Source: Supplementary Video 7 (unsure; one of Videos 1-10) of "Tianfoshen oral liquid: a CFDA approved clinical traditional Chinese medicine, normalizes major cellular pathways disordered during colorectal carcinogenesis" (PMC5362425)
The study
The authors test TFS, a liquid made from eight medicinal herbs and already used for lung cancer, on human colorectal cancer cells in culture and in mice, and look for its targets.

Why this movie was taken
It belongs to a set of paired culture movies, without and with TFS, of the colorectal cancer lines DLD-1, HT-29, LS174T and SW480 (treated: 2.63 mg/ml) and the colonic epithelial line NCM460 (treated: 10.5 mg/ml). This file may show any of these lines, with or without TFS. Cells sit in a 96-well plate in an IncuCyte ZOOM live imager. One panel, phase contrast, no fluorescent marker. The methods state one scan per hour for 48 h; the printed clock runs from day 0, 0:00 to day 2, 0:00. Field 2.40 x 1.80 mm; scale bar 500 µm.

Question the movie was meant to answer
How do the number, shape and coverage of the cells change, if at all, over two days in this culture condition?

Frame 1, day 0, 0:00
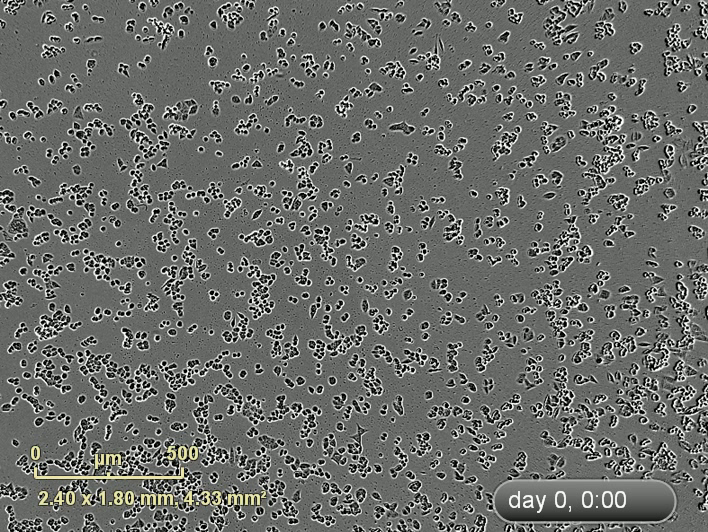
These are human colonic epithelial cells on the floor of a plastic well, probably the cancer line SW480 without TFS: the order of the supplementary files points to Video 9, although nothing in the frame names the line. Such cells grip adsorbed matrix proteins through integrins, flatten as actin pushes their edges outward, adhere to neighbours, and grow by division until islands merge. The experiment asks whether that programme runs its course over two days; an effective extract could slow division, loosen adhesion or kill cells.

At the start most cells are compact and round, thick enough to give strong phase halos, and they sit singly or in small clumps and chains with wide bare plastic between them. A minority have pulled into triangles or spindles, more of them toward the denser side of the field, so the surface does permit spreading. This need not mean recent seeding: SW480 is known to mix cobblestone, spindle and compact sphere-forming cells (PMC11379671), and to carry E-cadherin at the membrane only in occasional patches (PMC7561197). If this is SW480, roundness may be its normal state and E-cadherin only part of what holds its clumps.

Rounding alone does not mean death: dividing, weakly attached and dying cells can all look like this. Whether these cells multiply and cover the plastic, or stay round and break up, will separate those readings.

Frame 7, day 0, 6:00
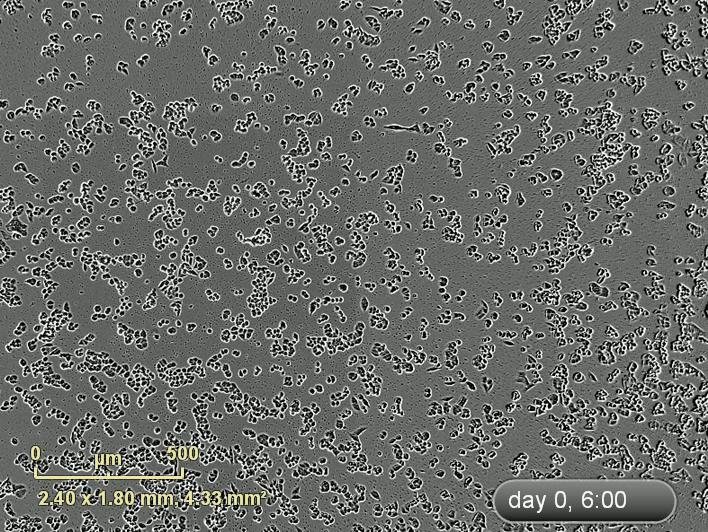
The cells are linking into fewer, larger groups while slowly gaining ground. Over six hours the number of separate groups falls by about one seventh as neighbours meet and small gaps between them close, yet spacing inside groups hardly changes, so this is joining more than tightening. The area under cells rises by roughly a tenth and the cell number by a little less, so early division probably supplies part of the gain. Short-range crawling, chance contact and daughters staying beside their sisters could all join groups; cadherins probably help hold them.

Most cells stay round and bright-edged, and the clumps keep their places from hour to hour, so they are anchored rather than floating. Near the upper middle, one broad, elongated body draws out into two bodies joined by a thin neck by 4:00, the neck almost vanishing at 5:00. By 6:00 they form a line about 120 µm long, a spindle touching a triangular cell. Two overlapping cells crawling apart, or daughters still separating, would explain this. A few flatter patches, by contrast, become more compact.

I see no mass detachment or widespread fragmentation. Six hours is short for a division cycle, so slow growth remains possible.

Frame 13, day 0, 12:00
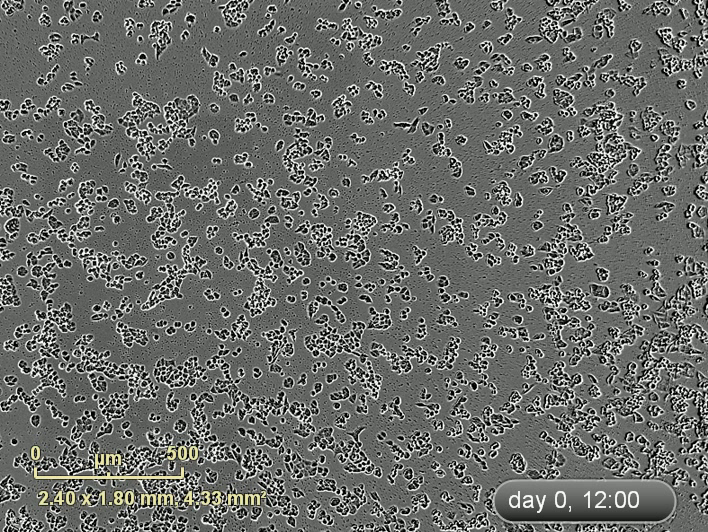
The cells are building multicellular islands, and they do it by actively rearranging on the plastic. Left of centre, a ragged chain and the loose cells beside it join into one slanting island, mostly within the first three hours; its members then stay together while its outline becomes smoother. Cells meeting by short-range crawling, with adhesive junctions then holding and cortical tension tightening the group, would explain this.

Grip on the substrate is improving in places: some clumps now have angular, closely fitted cells, especially toward the denser side, though many cells remain compact and bright-edged. Near the upper middle, the two bodies that drew apart are now plainly two cells in contact: the left one has shortened and the right one has swung oblique, so together they look forked. They separated and then stayed in touch, which fits weak but persistent adhesion.

The population is growing: cell number is roughly a quarter to a third above its starting value, and covered area has risen in step, so new cells rather than flatter ones account for most of the gain. Continued motility, rising number and the lack of widespread breakup argue against rapid killing; partial inhibition remains possible.

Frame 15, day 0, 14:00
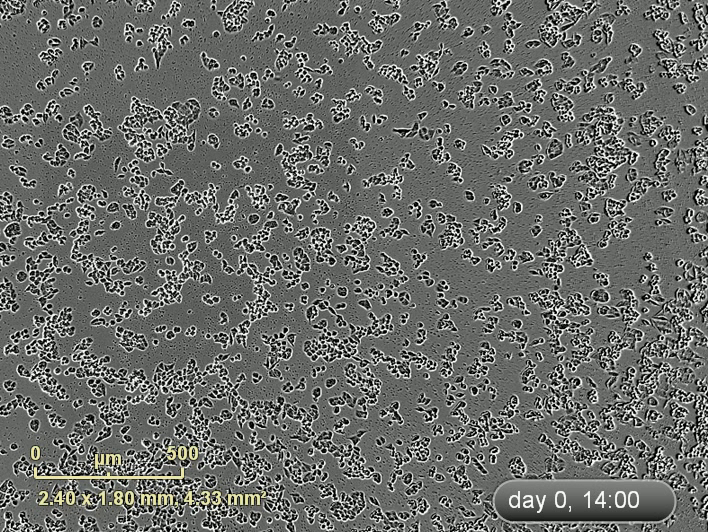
The islands are still being remodelled: their junctions hold cells together loosely enough for groups to change shape and partners within an hour. Left of centre, the slanting island loses its smooth, tapered outline by 13:00. Its cells then bunch toward its upper end, leaving a ragged tail by 14:00, so the smoothing I described earlier was temporary. Contraction of cortical actomyosin, with weak grip at the tail, would explain this.

Elsewhere groups are linking up. To the right of that island, a compact clump draws out downward into a chain that reaches the group below. Beneath them, a rounded island puts out pointed cells along its upper edge by 14:00, which suggests that its margin is now pulling on the plastic as well as on its neighbours.

Bare plastic remains wide. These two hours alone add too few cells to judge, but the population is now about 30% or more above its starting number, so regrouping goes on alongside division. Motility and growth argue against general toxicity so far; a milder slowing could still be hidden.

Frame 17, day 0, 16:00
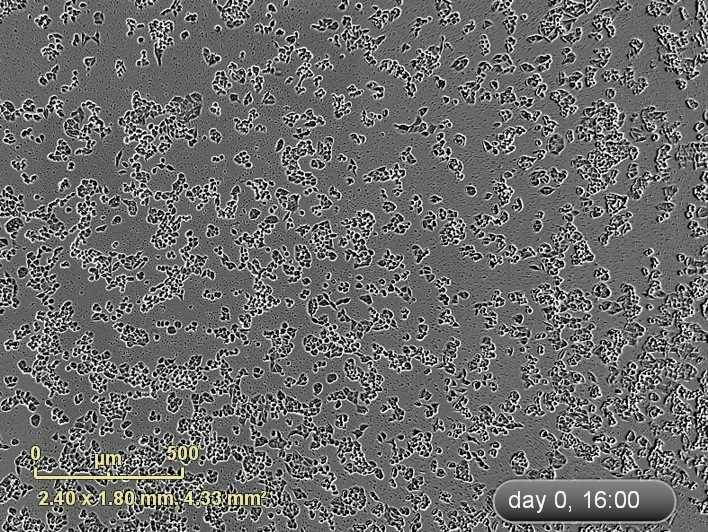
The islands keep exchanging shape, and the bunching I described left of centre proves as temporary as the smoothing before it. By 16:00 the slanting island has filled out toward its lower end again, its ragged tail replaced by a more continuous row of closely packed cells. The cells probably alternate between crawling outward and being drawn back by cortical tension, with adhesive contacts keeping most of them together. Just below, scattered cells gather into a small group, while the band further down packs into rounder, tighter clumps.

Local spreading also advances. In the middle of the field, several cells stretch into thin, touching spindles. Beside the large upper-left island, and in a rounded clump toward the upper right, halos weaken, suggesting that those groups are flattening onto the plastic, probably by forming more integrin adhesions.

Most cells remain compact and bare plastic persists, but growth is now separable from regrouping: cells cover nearly half the plastic, up from about a third at the start, and their number is more than 40% higher. That argues against complete growth arrest; mild inhibition remains possible.

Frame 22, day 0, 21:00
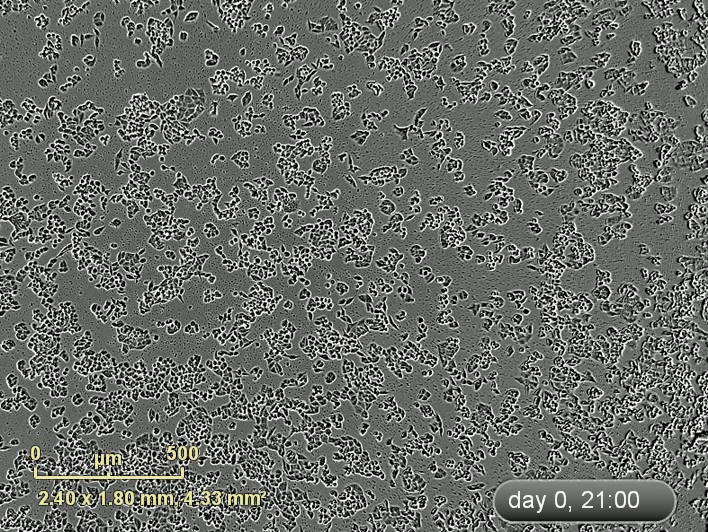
The islands are now gaining ground as well as regrouping: many are broader and more closely filled than at 16:00, and bare plastic is shrinking, most clearly in the left half and lower field. Left of centre, a ragged band draws its loose cells together and fills its gaps with angular, closely fitted cells, while the slanting island keeps its place and grows pointed cells along its edge. Cadherin contacts probably hold these groups together while integrin adhesions let their margins spread. Division probably contributes too, since small groups that stay in place look fuller, but I cannot follow single mitoses at hourly sampling.

Individual spreading stays reversible. The touching spindles in mid-field have largely given way to more compact cells, so that stretching did not last. At the far left, by contrast, a long, thin process appears by 19:00 and persists.

Gain without widespread breakup weakens complete growth arrest or general killing; partial inhibition remains possible.

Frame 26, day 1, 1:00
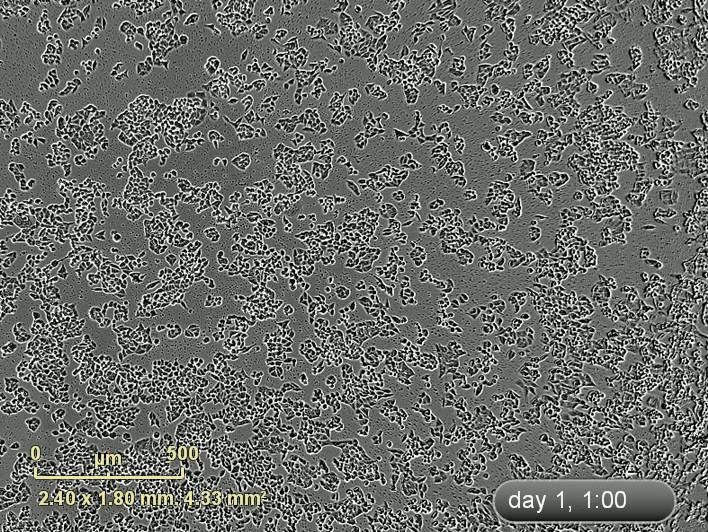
The islands are growing into one another, so the culture is shifting from scattered groups toward a connected, still open network. Left of centre, the slanting island stays in place and broadens, its gaps filled by closely packed cells. Just to its right, separate clumps become bridged into a larger irregular mass by 1:00. The gain is gradual from hour to hour, and islands that barely move become fuller, which fits division adding cells while margins crawl outward and cadherin contacts capture neighbours.

Growth is uneven. The large upper-left island packs cells into its previously flatter right end, whereas a row of small clumps below the slanting island hardly enlarges. Above, a small group extends a pointed process by 0:00 and keeps it at 1:00, so its grip on the plastic is working.

Coverage is clearly rising after a day, without widespread detachment or breakup. That argues further against strong toxicity, but without the paired movie slower growth under TFS cannot be excluded.

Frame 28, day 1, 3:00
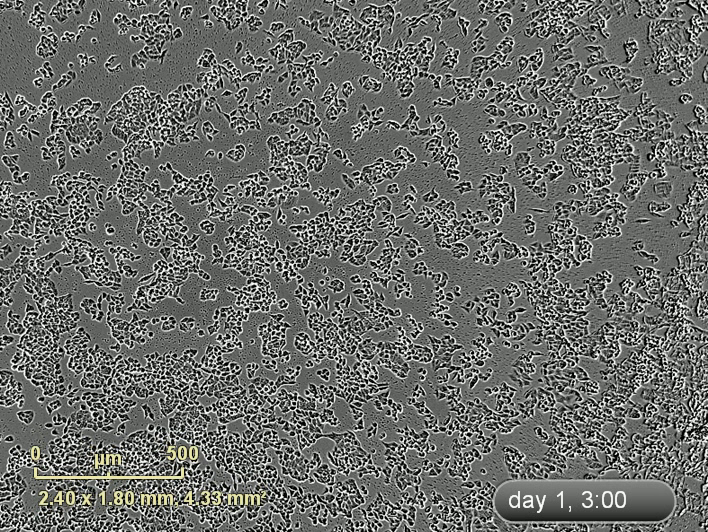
The islands are consolidating and expanding together: cells tighten contacts within groups while coverage rises by nearly 2% of the field per hour, about as fast as at any time so far. In the large upper-left island, the notch between its two lobes fills and its cells become more angular and closely fitted, with weaker internal halos. Cell-cell contacts are probably maturing as integrin grip flattens the cells. Division supplies cells too, since cell number keeps rising with covered area.

Margins stay mobile. The slanting island broadens at its upper end and has spindle-shaped cells along its edge by 3:00. Beside the large island, the small group keeps its pointed process, now close to a neighbouring cell. Below the large island, the rounded clump linking it to the column beneath thins into a narrow bridge, so merging remains reversible.

I see no widespread rounding, breakup or detachment. The culture remains viable, adhesive and growing, which argues against growth arrest but cannot by itself show whether TFS is present.

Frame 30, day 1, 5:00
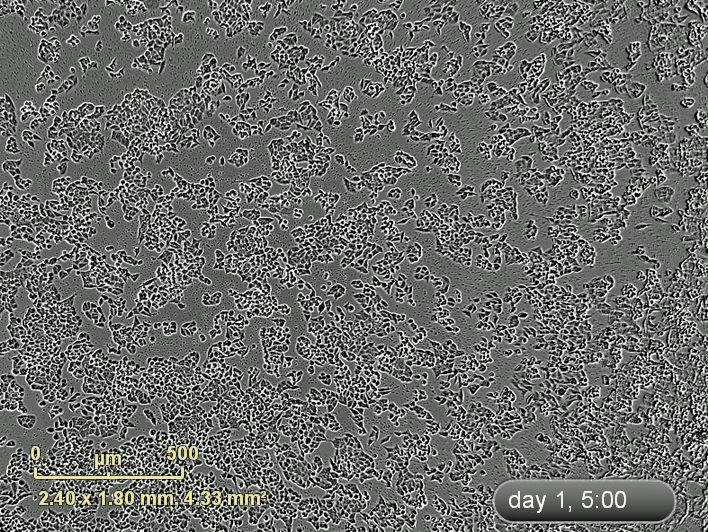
The islands are knitting into a network, with margin cells making the links. Left of centre, the slanting island's upper end and the column of cells above it close most of the bare strip between them, first with a few angular cells by 4:00, then with a nearly continuous packed join at 5:00. Along the column's left edge, cells stretch into long spindles. Thin cells also reach across from the band to its left, almost bridging that gap by 5:00. Integrin-based crawling probably brings these margins together and cadherins hold them on contact, while division may supply some of the extra cells.

Single cells seem to be recruited too: of two loose round cells beside that band, only one is still separate at 4:00, and a thin process lies close to it at 5:00. Joining the band is likelier than loss, but hourly frames cannot prove it.

The row of small clumps below still barely grows, so expansion remains uneven. I see no wave of rounding or breakup, and treatment stays undetermined.

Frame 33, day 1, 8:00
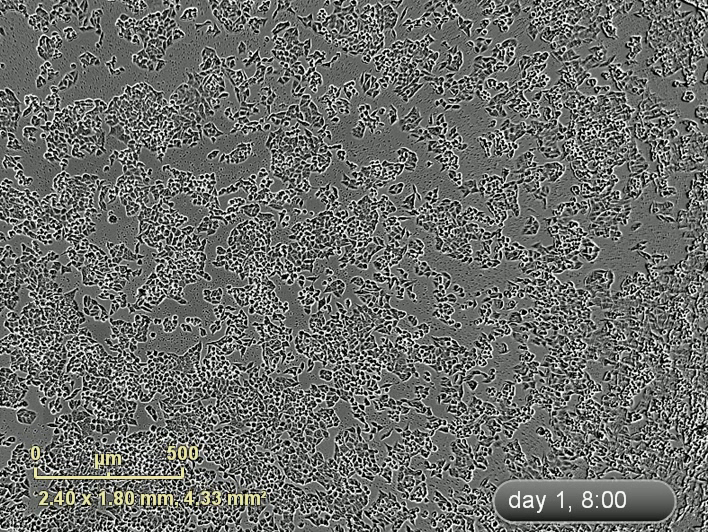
The cells are turning their network into packed sheet by closing gaps from within as well as along the margins. Near the centre top, a rounded island fills its internal hole by 8:00, and the column below loses the narrow gap between two clumps. Crawling can close such spaces within hours; division probably adds cells, since the islands grow denser without shrinking.

Margins are also pulling outward. Above the lower sheet, cells draw out a thin point at 6:00 that becomes a broad peak with concave sides, suggesting traction at its tip and tension along its edges. A nearby upright clump keeps its shape until 7:00, then loosens at its lower end into spindles while its upper cells meet the column.

The link to the left-hand band forms at only one point: a long spindle running down the column's left edge seems to touch the band's tip by 7:00. Above it the gap stays open around the loose cell that stayed separate earlier. That cell remains compact with a small bud or process beside it, so it is weakly spread but still present. The row of small clumps still lags. Overall coverage rises without widespread breakup, so these conditions permit expansion; its rate relative to control cannot be read from this movie.

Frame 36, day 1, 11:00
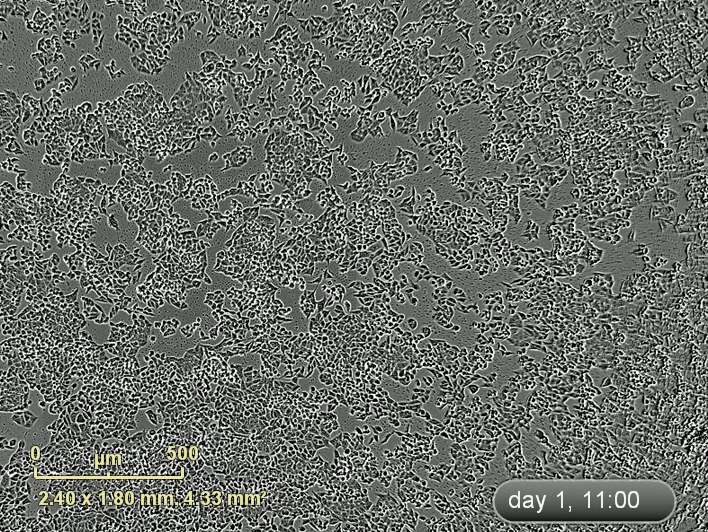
The cells are now joining the network through its side links, and covered area and cell number rise about equally, so new cells as well as crawling margins fill the plastic. From its peak, the lower sheet gains long, thin cells by 9:00 that run toward the loosened upright clump, and the two margins are connected by 11:00. That fits the traction I proposed at the peak: cells crawl along the edge and probably hold by cell-cell junctions on contact. In the rounded central island, cells become closely fitted with weaker internal halos, so they are probably flattening as they pack.

The lone cell in the gap toward the left-hand band stays round through 10:00, then appears elongated at 11:00. It was therefore viable; late attachment or recovery from prolonged rounding could explain this, and one hourly step cannot exclude division.

Expansion remains uneven. The channel beside the slanting island stays open, and the small clumps below mainly regroup. Coverage still rises without widespread breakup.

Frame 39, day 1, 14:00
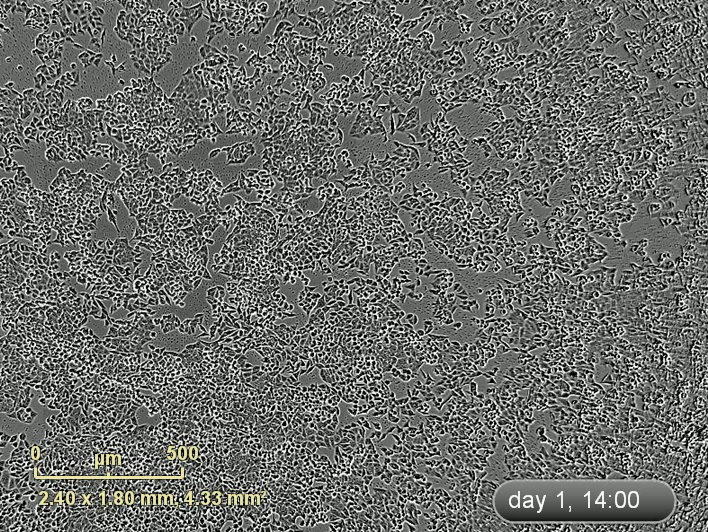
The cells are turning their network into a sheet with holes, closing the remaining channels mainly by margin crawling and bridging. The channel beside the slanting island, which I called open, narrows as pointed cells reach in from both sides, until only a thin slot and scattered pockets remain. The lagging row of small clumps is now being incorporated: spindle-shaped cells connect its right end to the sheet by 14:00. To the right of that row, a wide gap shrinks to a small, rounded hole by 13:00 and closes little further.

In the gap beside the left-hand band, the lone cell that had been round completes its recovery. By 12:00 it is a long spindle whose thin upper end reaches the rim, and it then lies across the hole. Its grip and actin protrusion therefore work, and it may be pulling between the plastic and its neighbours. A solitary round cell beside the row never flattens, so it may be unattached or dying.

Packing also tightens, and division probably contributes. Without widespread breakup, approach to confluence continues, though its rate relative to the paired culture cannot be read here.

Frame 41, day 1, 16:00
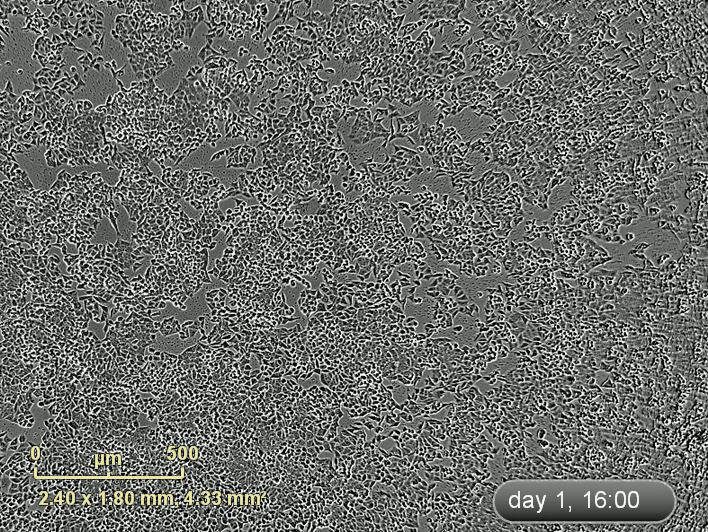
The cells are now slowly closing residual holes, and small ones lose proportionally more. The small rounded opening to the right of the row of clumps, which I said had nearly stopped closing, loses about half its area by 16:00, so that was only a pause. Small pockets just above that row and beside the slanting island also shrink as cells enter from their margins. Larger openings shrink more gently: the one above the row by about a fifth, and the one below it by about a tenth, keeping a smooth, curved border. The hole crossed by the once-round cell, now a long spindle, also narrows only a little and keeps its form. A similar edge advance removes a larger share of a small hole than of a big one, so geometry alone could explain much of this; tension along smooth margins may add to it.

The small island in the upper opening stays in place, its pointed cell still reaching out without joining the sheet.

Inside the sheet, cells pack more tightly and bright, rounded ones are scattered among them. Crowding or mitosis could explain that; hourly scans cannot show which. I see no breakup or widespread detachment.

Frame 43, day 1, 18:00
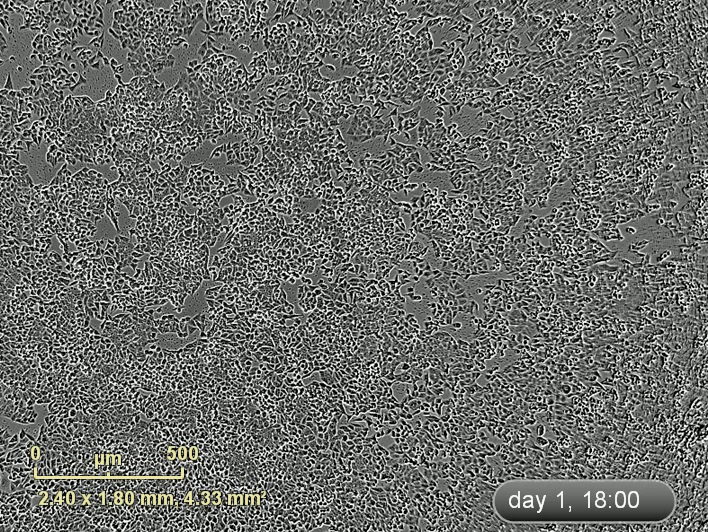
The cells are still closing the residual holes from their edges, and one smooth margin now advances faster. Below the row of small clumps, the opening whose curved border I thought might be held by tension is invaded from above: cells push in at 17:00, and by 18:00 it is a crescent with little more than half of its area at 16:00. It was already shrinking slowly, so tension never fully held that edge; local protrusion has sped it up. The neighbouring opening above the row loses about a third of its area, much of it from its narrow left arm, while its broad centre persists. A small pocket below and to the right of the row shrinks in both hours and is nearly filled.

Narrow spaces probably close first because few cells, crawling a short way, can meet and join there. The island in the upper opening becomes rounder and fuller, and its right side comes close to the sheet, while its leading cell makes no steady advance. The hole crossed by the long spindle cell changes little.

Packing stays tight without widespread detachment; division probably contributes.

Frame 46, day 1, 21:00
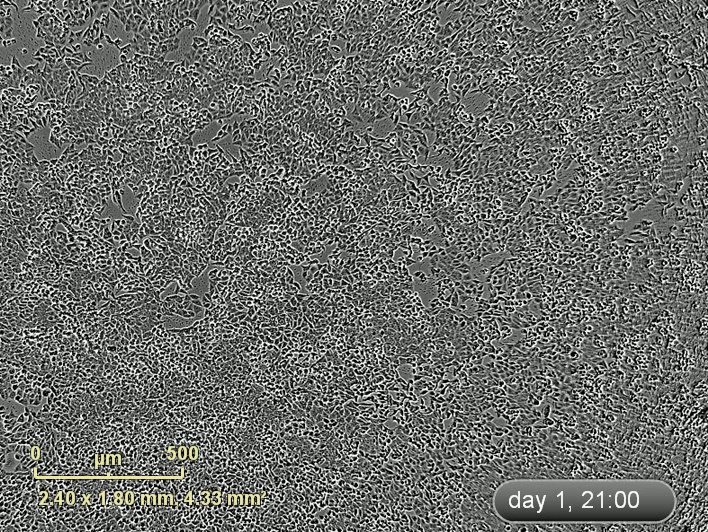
The cells are finishing their sheet by pinching the remaining openings into smaller pockets, which is how crawling margins usually close an irregular gap. Above the row of small clumps, the opening's left arm is cut off from its broad centre by 20:00 and survives as an isolated pocket, while the centre shrinks. The slender slot running up from it is reduced to a line by 21:00. At the far left, an opening loses its side arm and becomes a compact hole, and toward the right edge a large opening is substantially filled.

Closure is still uneven: the crescent below the row remains, as does the hole split by a long spindle cell. In the upper opening, elongated cells now divide the space beside the small island, so its margin seems to be linking to the sheet after its earlier hesitation.

The whole field shifts slightly, so I judge holes by their neighbours. Division probably supplies cells too, but packing hides it. I see no widespread detachment; whether TFS is present remains undetermined.

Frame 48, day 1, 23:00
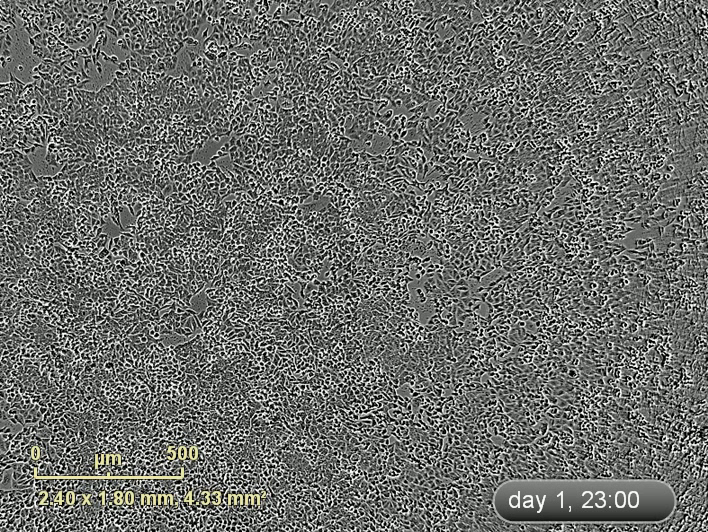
The cells keep sealing their sheet, and two of the slower openings are now giving way. The hole crossed by the long spindle cell shrinks in both hours, by about a third altogether, as pointed cells push in around its rim with the spindle still crossing it; its slow stretches were therefore no fixed limit. The crescent below the row of small clumps also loses about a third by 23:00. Above it, the isolated pocket is nearly filled and the centre loses its tapered upper end. Small pockets near the split hole close by 22:00.

In the mid-field opening, rounded cells lie on formerly bare plastic by 23:00. They could be crawling in from the margin, dividing there, or settling after loosening elsewhere.

Radial, pointed margin cells suggest actin-driven crawling more than a contracting ring, and division may add crowding. The field shifts by 23:00, so I compare holes by their neighbours. The upper-left openings persist, and I see no general rounding or detachment.

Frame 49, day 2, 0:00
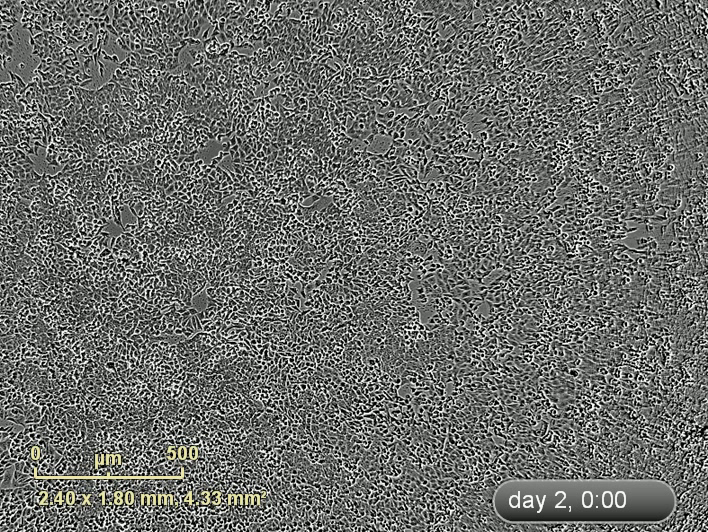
The cells end the two days as a nearly continuous, crowded sheet, still sealing its last gaps by crawling from the edges. In this final hour, the crescent below the former row of small clumps shrinks to a sliver, beneath elongated cells fanned across the bridge that separates it from the opening above. That upper opening barely changes. The hole crossed by the long spindle narrows slightly. Near the upper middle, an opening loses its side arm and becomes compact, another case of narrow spaces closing first. The mid-field opening is slimmer, and the rounded cells in it now seem to be part of its margin, which favours viable cells over debris.

The upper-left holes and one near the right edge persist. Cells now cover about nine tenths of the plastic, against about a third at the start, and roughly three cells stand where one did, so division rather than spreading made most of this sheet. No general detachment or breakup appeared. In the similar-looking culture that file order makes the SW480 plus TFS movie, coverage at this time is only about 40% and cell number shows no lasting gain. That contrast fits an untreated control here, though no label confirms either identity.

